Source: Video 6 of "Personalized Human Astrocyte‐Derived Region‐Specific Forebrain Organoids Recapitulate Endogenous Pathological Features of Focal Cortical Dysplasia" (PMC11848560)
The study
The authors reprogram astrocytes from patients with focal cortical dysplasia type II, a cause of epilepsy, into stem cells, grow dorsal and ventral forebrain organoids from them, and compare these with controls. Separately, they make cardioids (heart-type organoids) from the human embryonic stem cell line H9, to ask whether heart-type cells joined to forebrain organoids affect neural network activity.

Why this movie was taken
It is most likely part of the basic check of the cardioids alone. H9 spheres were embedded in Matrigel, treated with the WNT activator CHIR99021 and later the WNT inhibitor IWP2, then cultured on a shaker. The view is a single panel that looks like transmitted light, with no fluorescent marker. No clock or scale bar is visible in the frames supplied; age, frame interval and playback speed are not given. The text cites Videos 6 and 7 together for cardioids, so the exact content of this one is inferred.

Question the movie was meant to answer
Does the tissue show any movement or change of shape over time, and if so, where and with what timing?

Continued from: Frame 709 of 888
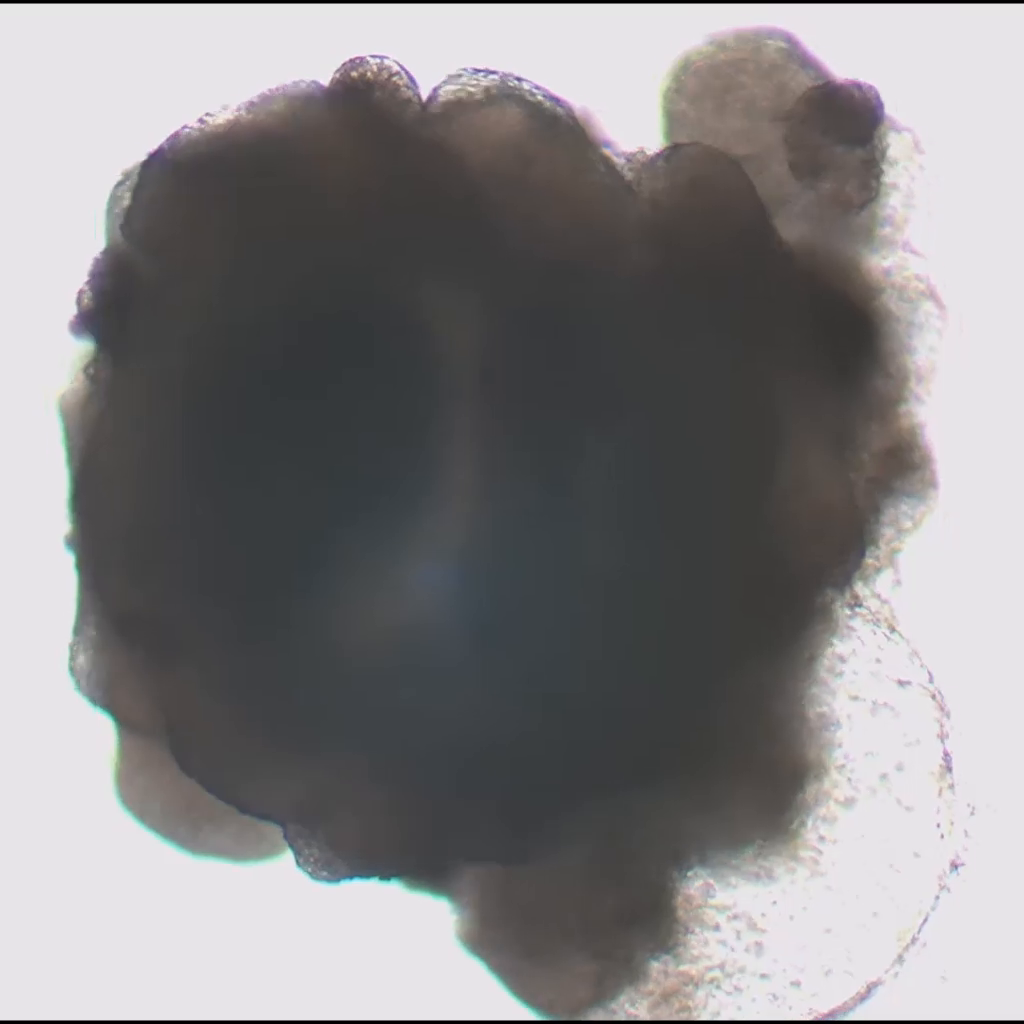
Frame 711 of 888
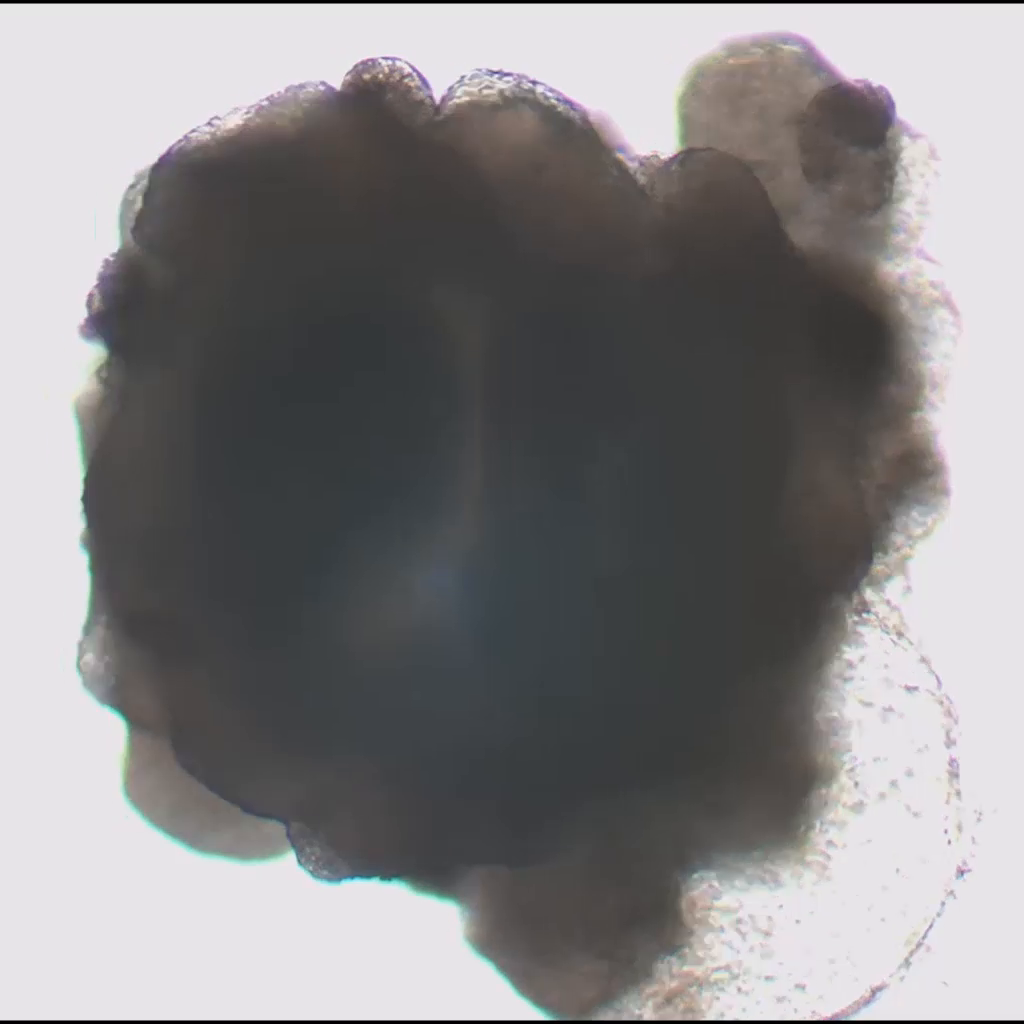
The organoid is at full speed in the outward phase of its eighth sway. The upper lobes, cyst and both flanks travel clearly farther toward the side with the thin-walled bulge than in the previous two frames, while the lower lobes and bulge rim move about half as far and the margin between the lower lobes still hardly moves. Continued movement over several frames would suit cardiomyocytes building tension while calcium stays high and sarcomeres shorten against tissue stiffness and drag, although a nudge from outside could also carry the mass this far.

The cyst's dome dips, while the small dense lobe overlapping it moves sideways at nearly constant height. That hints at local deformation as well as tilt, perhaps a soft, passive wall being pulled by its neighbours. The organoid is only just starting to narrow at mid-height, by less than 0.5%, so narrowing lags behind the sway. Relaxation has not visibly begun.

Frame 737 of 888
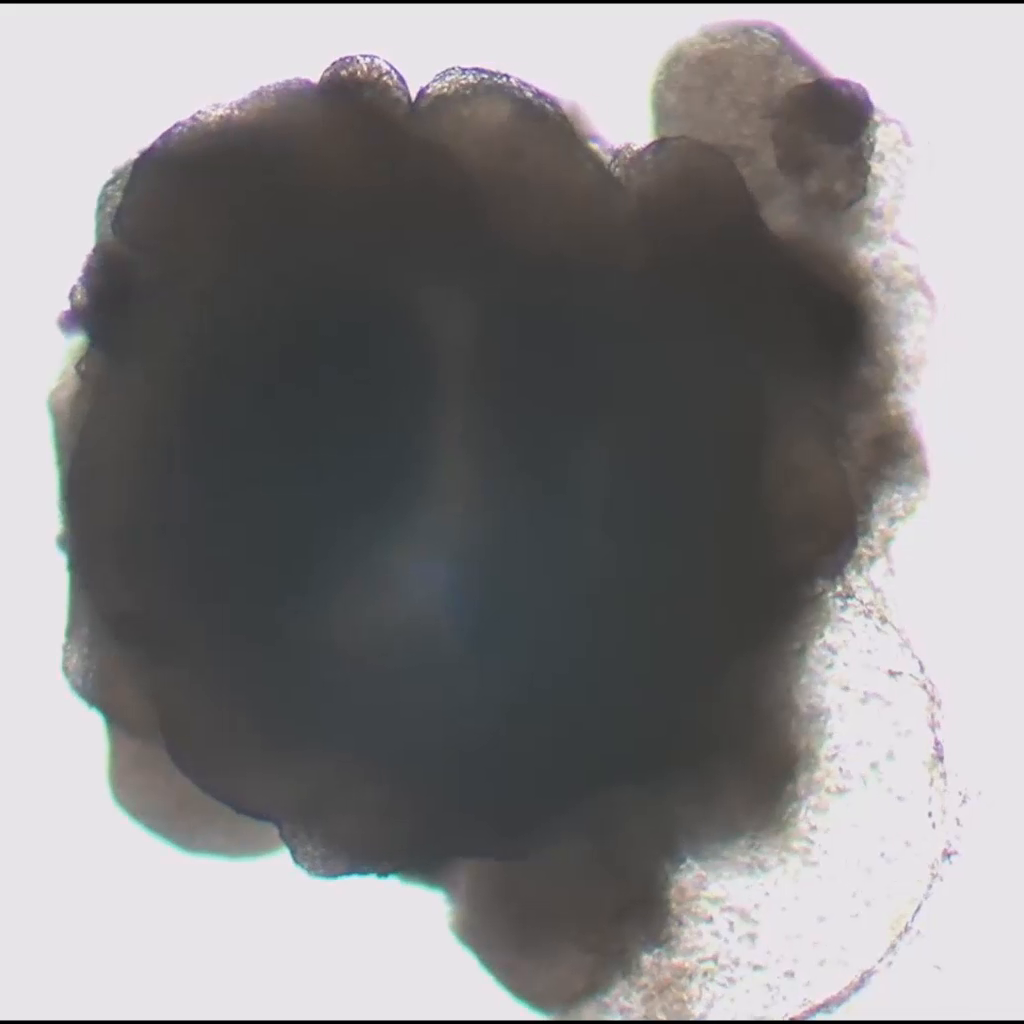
The organoid reaches the end of its eighth outward stroke and then relaxes, its recoil again taking much longer than the stroke. The flank opposite the thin-walled bulge keeps moving toward the bulge until about frame 715, returns fastest from about 717 to 725, then slows and is close to rest at 737. In cardiac tissue, calcium removal lets sarcomeres release tension. Stretched matrix and tissue would then pull the mass back, with drag slowing the end. A nudged, tethered mass would settle in a similar way.

The organoid narrows at mid-height by about 1.4% around the peak and has regained most of that by 737, so a recoverable shape change accompanies the sway.

The cyst dome rises almost fully by 719, when less than half of its sideways return is done. The small dense lobe over it rises as well, goes briefly above its resting height near 717, and then settles. Vertical recovery thus runs ahead of sideways recovery in both, which could mean elastic bending of the cyst wall, or tilt of the mass seen at two depths. The upper lobes and both flanks travel farther than the lower lobes and bulge rim.

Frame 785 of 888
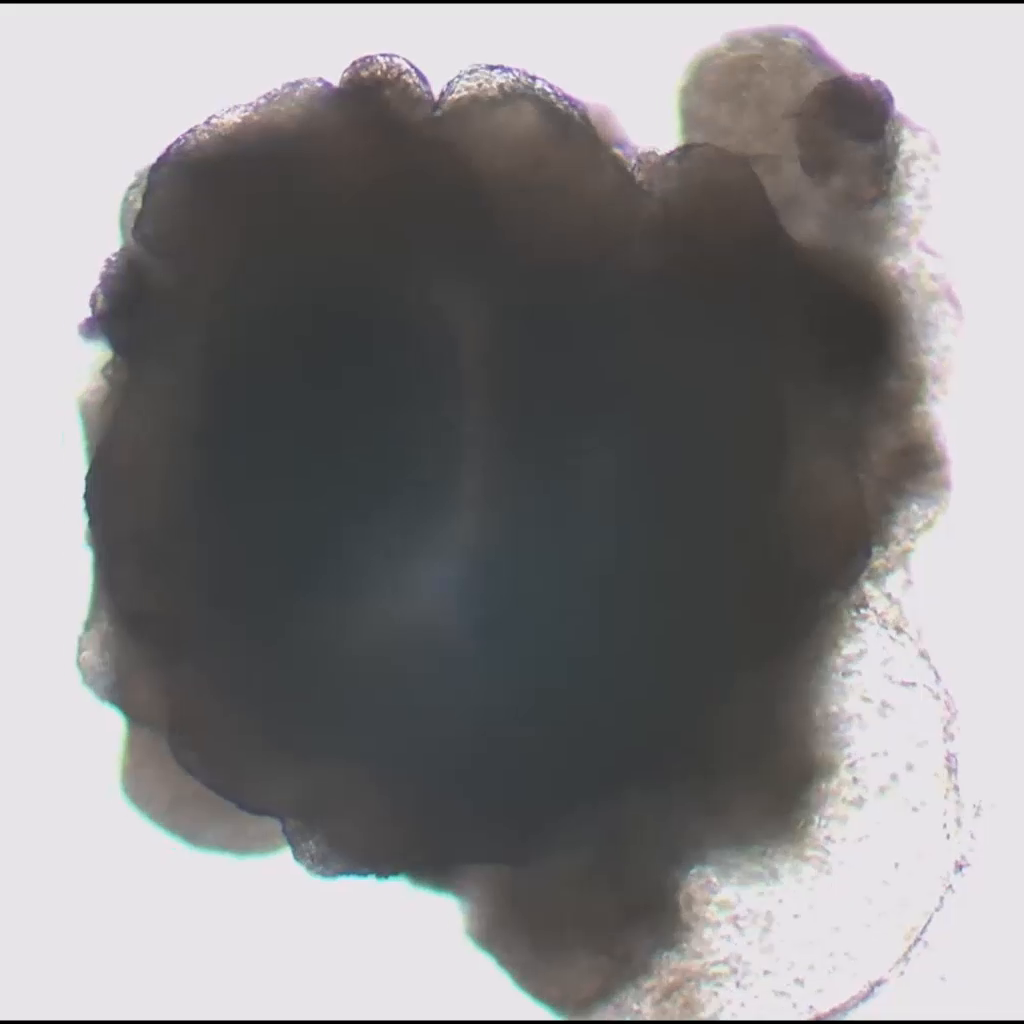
The organoid rests until about frame 778, then makes a ninth sway that is at its peak by 785. Its onset falls about 71 frames after the eighth. Recovery from the eighth stroke was nearly over by 737, with the flank opposite the thin-walled bulge creeping only slightly afterward.

This return to a roughly 71-frame spacing weakens my suggestion that the pacemaker had simply slowed. Pacemaker-like cells that kept firing, with some impulses failing to spread through immature or patchily coupled cardiomyocytes, would explain gaps of one and two intervals. A switch in firing rate, or regular external disturbance, could still do so.

The upper lobes, cyst and both upper flanks shift most, the lower lobes and bulge rim less, and the margin between the lower lobes little. The cyst dome again sits lower than at rest while its overlying dense lobe does not, and the flank's translucent border narrows as darker tissue reaches its edge. The organoid is about 1.3% narrower at mid-height than at rest, as at earlier peaks. Shortening between the flanks would do this, although repeatable tilt could contribute.

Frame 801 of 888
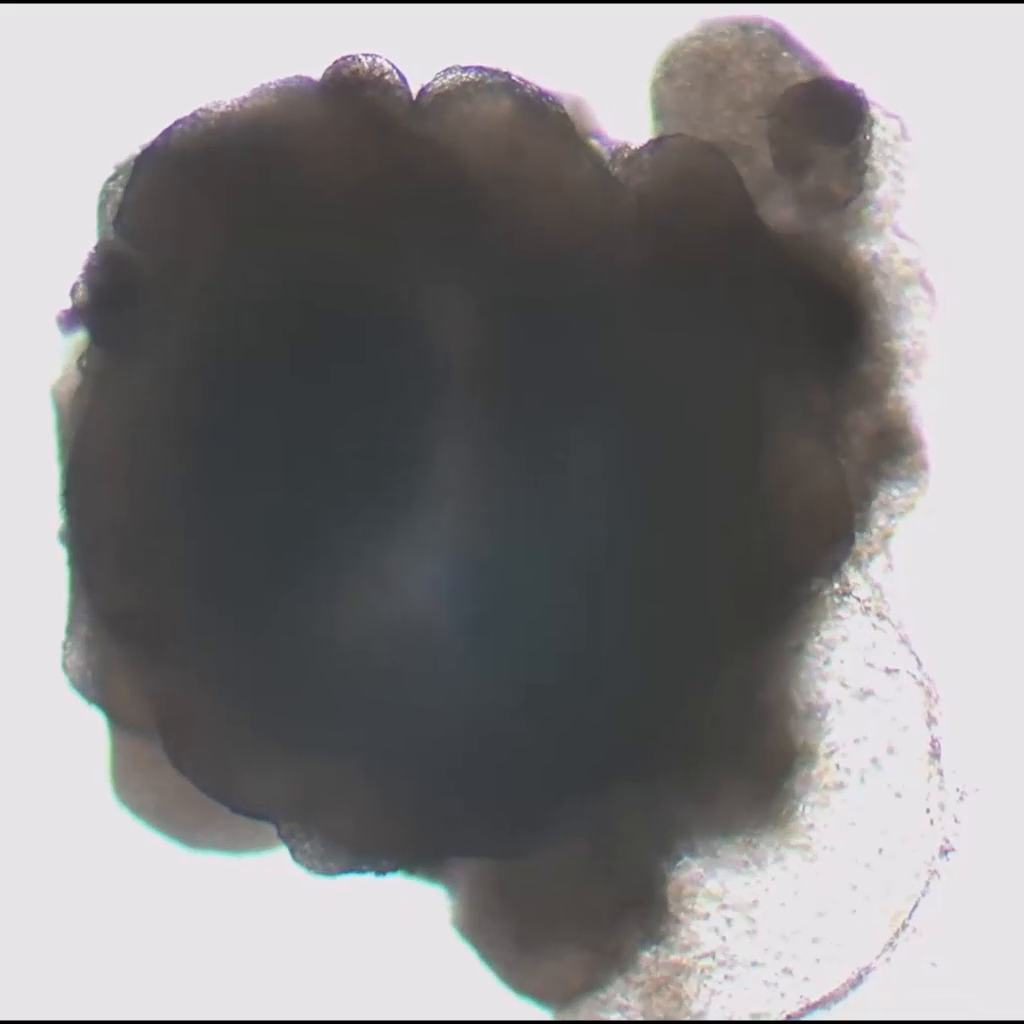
The organoid relaxes from its ninth sway across this whole interval. The flank opposite the thin-walled bulge is already moving back by about frame 788 and still drifts outward at 801, so fast displacement with slow recovery recurs. If cardiomyocytes drive it, their tension would fall as calcium is pumped away, while stretched tissue and drag draw out the return. The organoid regains only part of its lost mid-height width by 801, so the shape change outlasts much of the sideways return. A nudged, tethered mass could drift back in a similar way, but would not need to change width.

The cyst dome rises mostly by 788, before most of its sideways return. Its overlying dense lobe also rises briefly, to above its resting height, and then sinks back. This repeats the order seen after the eighth sway, suggesting a reproducible mechanical response in tilt or wall bending.

The bulge rim and lowest lobe travel a little over half as far as the cyst and upper lobes, and the margin between the lower lobes moves least.

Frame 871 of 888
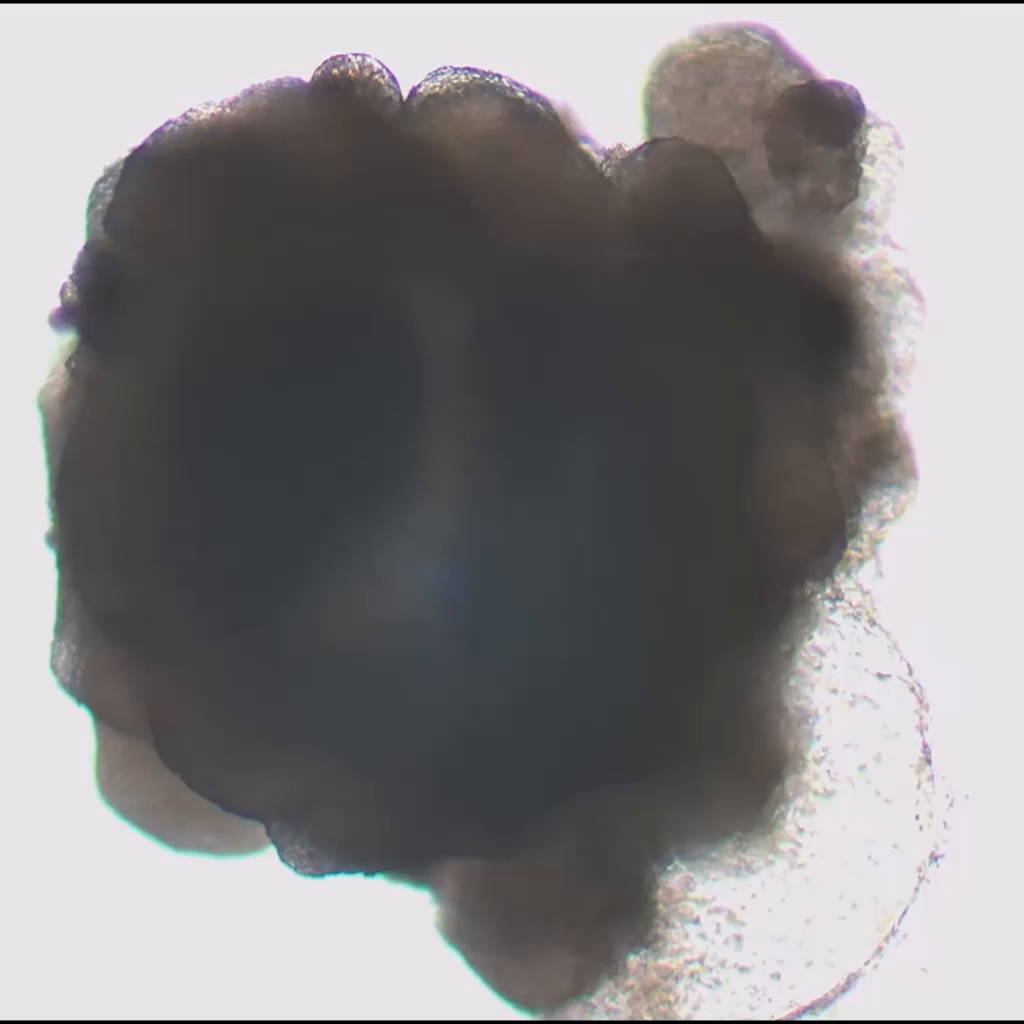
The organoid finishes relaxing from its ninth sway, makes a tenth, and recovers again. The flank opposite the thin-walled bulge is at rest by about frame 824. The tenth stroke starts at about 835, peaks near 841 to 843, and is mostly undone by 859. It follows the ninth by only about 57 frames, so I should not treat 71 frames as a fixed pacemaker interval. Immature pacemaker-like cells with variable firing, or competing sites, could explain early strokes and long pauses without conduction failure alone. This stroke is also somewhat smaller than the ninth, as the early fifth one was, which would suit cardiomyocytes excited before they had fully recovered. Irregular external jolts would have no obvious reason to be weaker when early.

The cyst dome is low near 837 but raised by 848, while the flank is still displaced, matching the two previous recoveries. The organoid narrows at mid-height by about 1% and widens again.

Recovery once more carries the mass past its former rest. By 871 the lowest lobe lies about 0.8% of the organoid's width beyond its place before this stroke and the cyst about 0.6%, which suggests slipping or viscoelastic settling of its contacts.

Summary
This tissue is most likely an H9 cardioid, built through WNT activation and then WNT inhibition. In working cardiac tissue, pacemaker-like cells trigger coupled cardiomyocytes. Calcium release shortens sarcomeres, then calcium removal and elastic recoil restore shape. Without reporters, only the mechanical result is visible here.

The organoid makes ten nearly identical strokes toward its thin-walled bulge, beginning near frames 62, 137, 204, 278, 321, 416, 565, 708, 779 and 836, with none hidden between them. Each carries the upper lobes and flanks about 3% of the organoid's width in roughly 7 frames and takes 20 or more to recover. Lower lobes and bulge rim move about half to three-quarters as far, and the margin between the two lower lobes hardly moves. At each peak the organoid narrows at mid-height by about 1 to 1.7% and its dark silhouette shrinks by under 1%, then both recover.

The organoid does not return to the same place. After every stroke it rests about 0.3 to 0.8% of its width farther from the bulge side, totalling about 5 to 7% by the end, with about one degree of rotation.

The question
Yes. The tissue both moves and changes shape, in repeated fast strokes with slower recovery; frames 61–91, 563–601 and 707–741 show this best. Successive gaps are about 75, 67, 74, 44, 95, 149, 143, 71 and 57 frames. Seconds and beat rate cannot be derived.

Motion is strongest in the upper lobes, cyst and upper flanks and least at the lower margin. Mid-height narrowing, a still lower margin and a fixed waveform make passive rocking or a shifting stage unlikely, and cardiomyocyte contraction is the best explanation. Its site stays hidden in the opaque core, and tilt may contribute to the narrowing. A companion movie, Video 7, shows electrical activation sweeping repeatedly across an electrode array, which fits excitable tissue if its sample is also a cardioid.

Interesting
1. Beat timing is irregular but not shapeless. Four gaps are 67 to 75 frames, two are about double, and the early fifth beat plus its pause also add up to double (139). Dropped and premature beats on a roughly 71-frame cycle would do this, but the last gap of 57 does not fit and nine gaps cannot prove it. Variable beat rate is a recognised, measured property of human stem-cell-derived cardiomyocytes (PMC6773847). Calcium or voltage imaging would show whether impulses occur in the silent intervals.

2. Strokes are larger after longer rests: the smallest (fifth) follows the shortest gap, and the two largest (seventh and eighth) follow the longest (correlation 0.87, nine gaps). Refilling of calcium stores could cause this, and stem-cell-derived cardiomyocytes have been reported to contract less at higher rates (PMC7511828). Incomplete settling before early beats could add to it. Pacing at set intervals would test it, and blebbistatin should abolish the strokes if actomyosin contraction drives them.

3. The resting position advances in a step with each stroke, and barely changes in the 60 frames before the first, so steady dish drift does not explain it. The strokes probably make weak contacts with dish or matrix slip or creep. A speck outside the bulge advances too, but moves less than the tissue during strokes, so surrounding gel may be dragged along. Fixed beads on the dish would settle this.

4. The cyst dome dips early in each stroke and regains its height before most of its sideways return. This could reflect wall bending, pressure transmitted through fluid, or tilt. I am confident of the order, less of the cause. Fast light-sheet imaging and puncturing the cyst would test it, with cTnT staining to map cardiomyocytes.

